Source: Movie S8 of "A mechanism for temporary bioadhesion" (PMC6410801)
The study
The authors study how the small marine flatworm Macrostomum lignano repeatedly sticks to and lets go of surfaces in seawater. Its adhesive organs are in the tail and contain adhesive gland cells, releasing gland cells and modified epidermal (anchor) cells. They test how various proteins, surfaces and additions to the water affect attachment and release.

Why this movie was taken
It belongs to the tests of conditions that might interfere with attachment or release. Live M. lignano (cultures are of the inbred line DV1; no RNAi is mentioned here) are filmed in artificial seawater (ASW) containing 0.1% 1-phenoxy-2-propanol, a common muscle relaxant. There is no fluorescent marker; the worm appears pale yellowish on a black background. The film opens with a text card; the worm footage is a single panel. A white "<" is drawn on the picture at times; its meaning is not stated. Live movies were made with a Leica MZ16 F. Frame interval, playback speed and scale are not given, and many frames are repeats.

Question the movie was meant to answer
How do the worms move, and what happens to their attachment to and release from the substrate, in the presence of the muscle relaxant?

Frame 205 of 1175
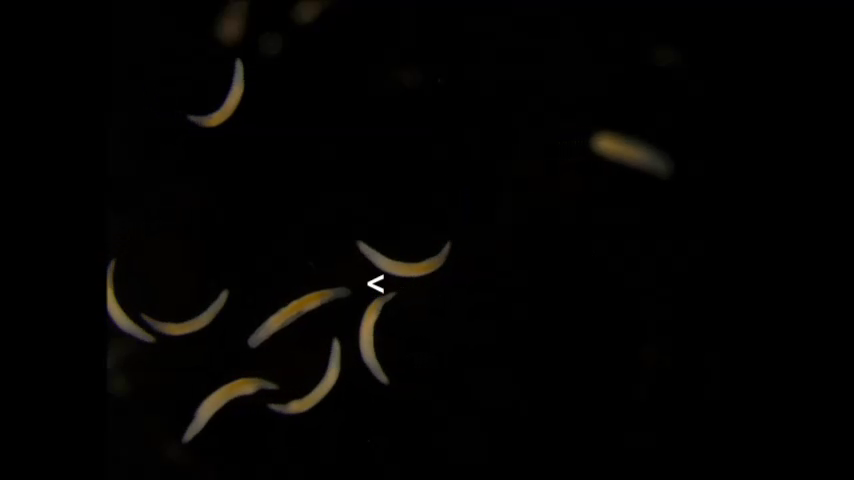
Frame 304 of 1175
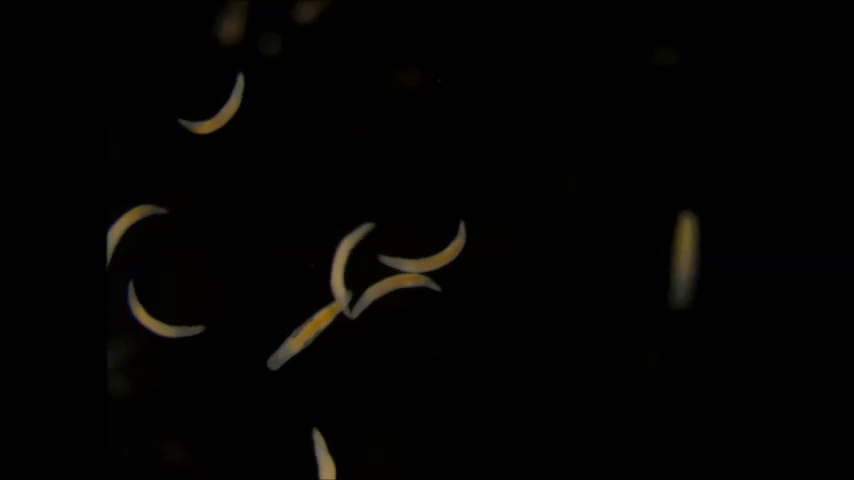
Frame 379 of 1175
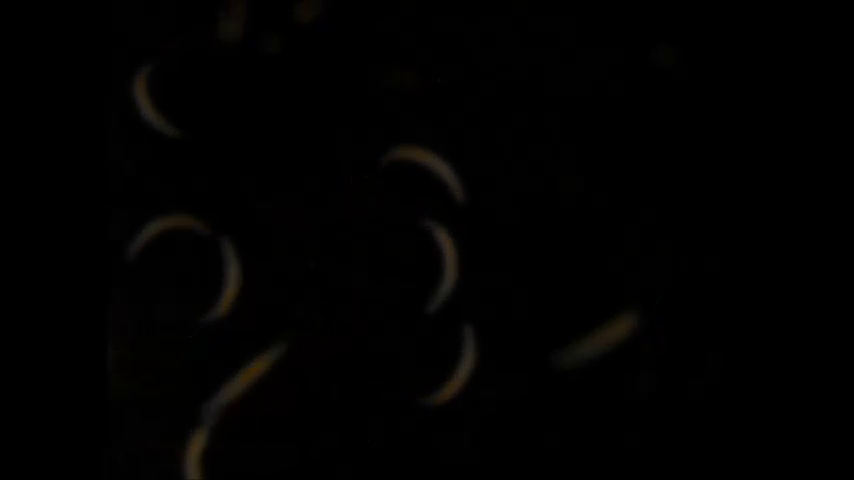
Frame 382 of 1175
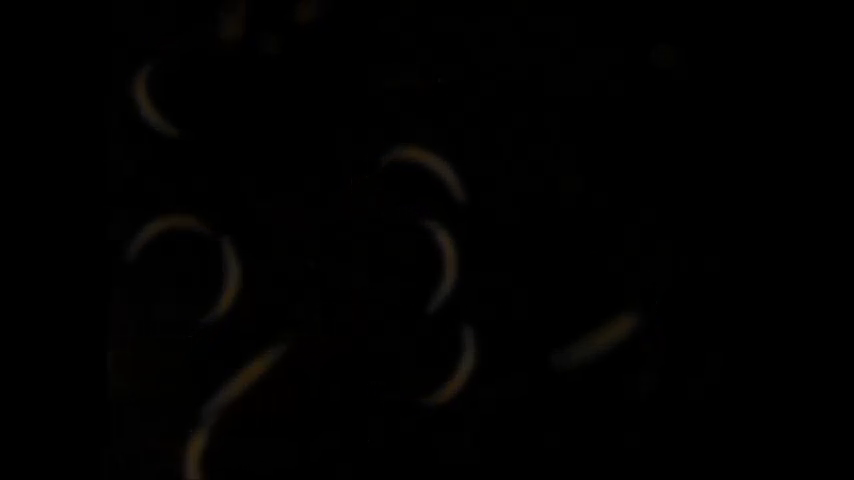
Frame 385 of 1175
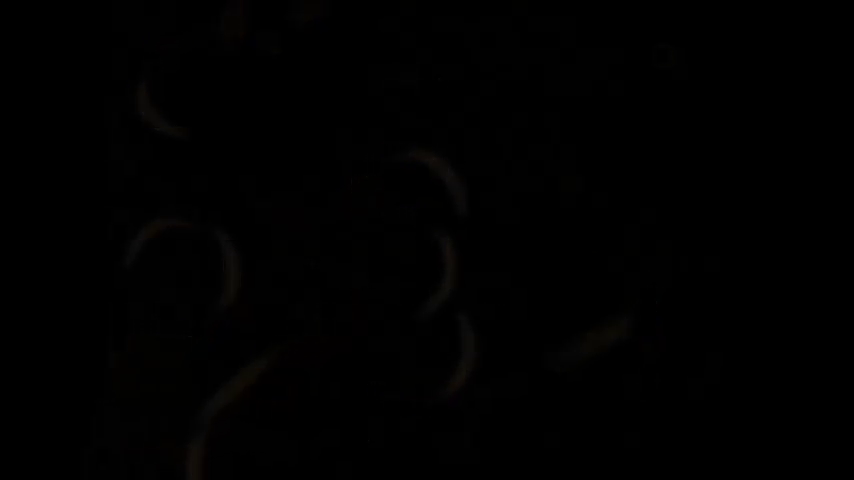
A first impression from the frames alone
A free worm reverses its circling direction after rolling over the tethered worm. Seen: at frames 106-235 this worm circles anticlockwise in the image, concave toward its left as it moves head-first. At 258 it is pressed against the tethered tail. At 280 it looks straight and broad as it crosses. By 302-325 it is a crescent again, but concave toward its right, and at 347-379 it goes round clockwise. The whitish patch helps keep its identity. The notes record the push and the crossing but not this reversal. Inference: the bend itself need not have changed. A worm lying on its side with a fixed dorsoventral bend would turn left or right depending on which side faces up, so a roll of about 180 degrees, passing through a face-on view at 280, would reverse the circle. This would explain why relaxed neighbours circle both ways without active steering. Its main rival is that contact triggered a muscular bend reversal despite the relaxant.

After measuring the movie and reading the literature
One rolled flatworm reverses its circling direction
One of seven drug-relaxed, curved flatworms changed its circling direction while crossing a stuck neighbour, and its shape during the change is better explained by its rolling over than by its bending the other way.

What could not be tested comes first: there is one event, no side view, and no other movie with relaxed free swimmers. The cause is therefore inferred.

Worms in the relaxant keep swimming although they hardly flex. M. lignano moves by ciliary beating, so a relaxed worm behaves like a bent, self-propelled body. In the first clip each in-focus free worm circles toward its concave side (22 of 22 track segments). Of seven such worms, five go anticlockwise, one clockwise, and one changes.

That worm, with a pale patch near its tail, circles anticlockwise until its head wedges against a tethered neighbour. At about frame 265 it slips past, looks straight near 283, and emerges curved the other way. Its heading turns anticlockwise before 283 and clockwise after. Tracking is unbroken, so animals were not swapped.

Did it rebend, or roll? A fixed-length worm rebending in the picture plane must become about 110 pixels from tip to tip; a rolled crescent keeps its tip distance. It stayed at 92-96 pixels: the roll model errs by 1.4 pixels, the rebending model by 11.7. At mid-event the head is broader and the pointed tail blunt, as in a flat animal seen face-on. The patch lies in the concave half before and after, having changed image side.

Three results weaken this. Active worms in Movie S7 change length freely, so rebending with a matched contraction is not excluded by tip distance alone. The patch crosses later than the bend, at about 297 rather than 282, in frames where it is dim. And a blurred worm turns with little visible bend. I put the roll at 90%.

The squeeze past the tethered tail probably caused it, from timing and because the tethered worm also flattened by the end. Other contacts caused no flip, and an active twist is not excluded. The first reader's wider idea, that side-up explains why neighbours circle both ways, is plausible but untested: no anatomy shows which side faces up.

The paper says only that the relaxant stops contraction and spares adhesion and release; Figs 5-7 and the supplement show nothing on circling. The principle is published for mouse sperm, in more than 50 cells, including reversal by one roll. My searches found no flatworm case. This is a real single event and a modest new instance of a known geometric effect.

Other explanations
In-plane muscular reversal, with or without contraction that happens to keep the tips 92-96 px apart: 8%. For: unrelaxed worms bend both ways and change length, and the patch crosses after the bend does. Against: broad head and blunt tail only at mid-event, and the patch ends on the other image side, in the new concave half; an in-plane left-right rebend would leave it where it was.

Identity swap: excluded for 255-311 by continuous tracking; under 2%.

Edit or mirror artefact: neighbours, arrow and tethered worm are continuous; under 1%.

Active muscular twist driving the roll: not excluded, about 20%. The tethered worm also goes from slightly bent and narrower (sagitta 6-8, mean width 14.1 px at 141-213) to straighter and broader (0.5-2, 15.2 px at 331-363), which suits a mutual push but does not prove it.

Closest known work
Nearest, opened: PMC4354980. Mouse sperm that do not roll swim in circles whose direction follows the side facing the viewer, without exception in more than 50 cells; a single roll changes clockwise to anticlockwise or back. Same geometry and consequence. What is left as new is only the setting: a multicellular relaxed flatworm with a static bend, rolling at a contact, in one case.

Also opened: PMC7053086 (M. lignano moves by ciliary beating, MgCl2 anaesthesia, no circling in passages read) and PMC4016567 (MgCl2 relaxation before fixation).

Not opened, from search results only: PMC8387022 (rolling lets asymmetric sperm progress), PMC8479359 (L-shaped microswimmers), PMC5384828 (sleeping C. elegans flip 180 degrees, needing sublateral motor neurons).

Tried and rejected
Plain segmentation merged the two worms, so the tethered worm was masked out at 267-299 and outlines checked. The first patch locator jumped to its window edge in some frames; it was replaced, with 355 discarded because two worms were merged. Frames after 369 are in the fade.

S7 as a positive control for in-plane bending: chord falls only weakly with bend (r = -0.24), because those worms also extend and contract and the clip changes magnification or worm. It does not validate the fixed-length in-plane model.

The blurred upper-right worm turns clockwise while broad and nearly straight (width 22-24 px, sagitta 1-6): it is out of focus and uncounted, but speaks against visible bend being the only source of turning.

Contact does not always flip a worm: crossings at 147-195 and 323-353, and repeated touching of the two left worms, caused no reversal.

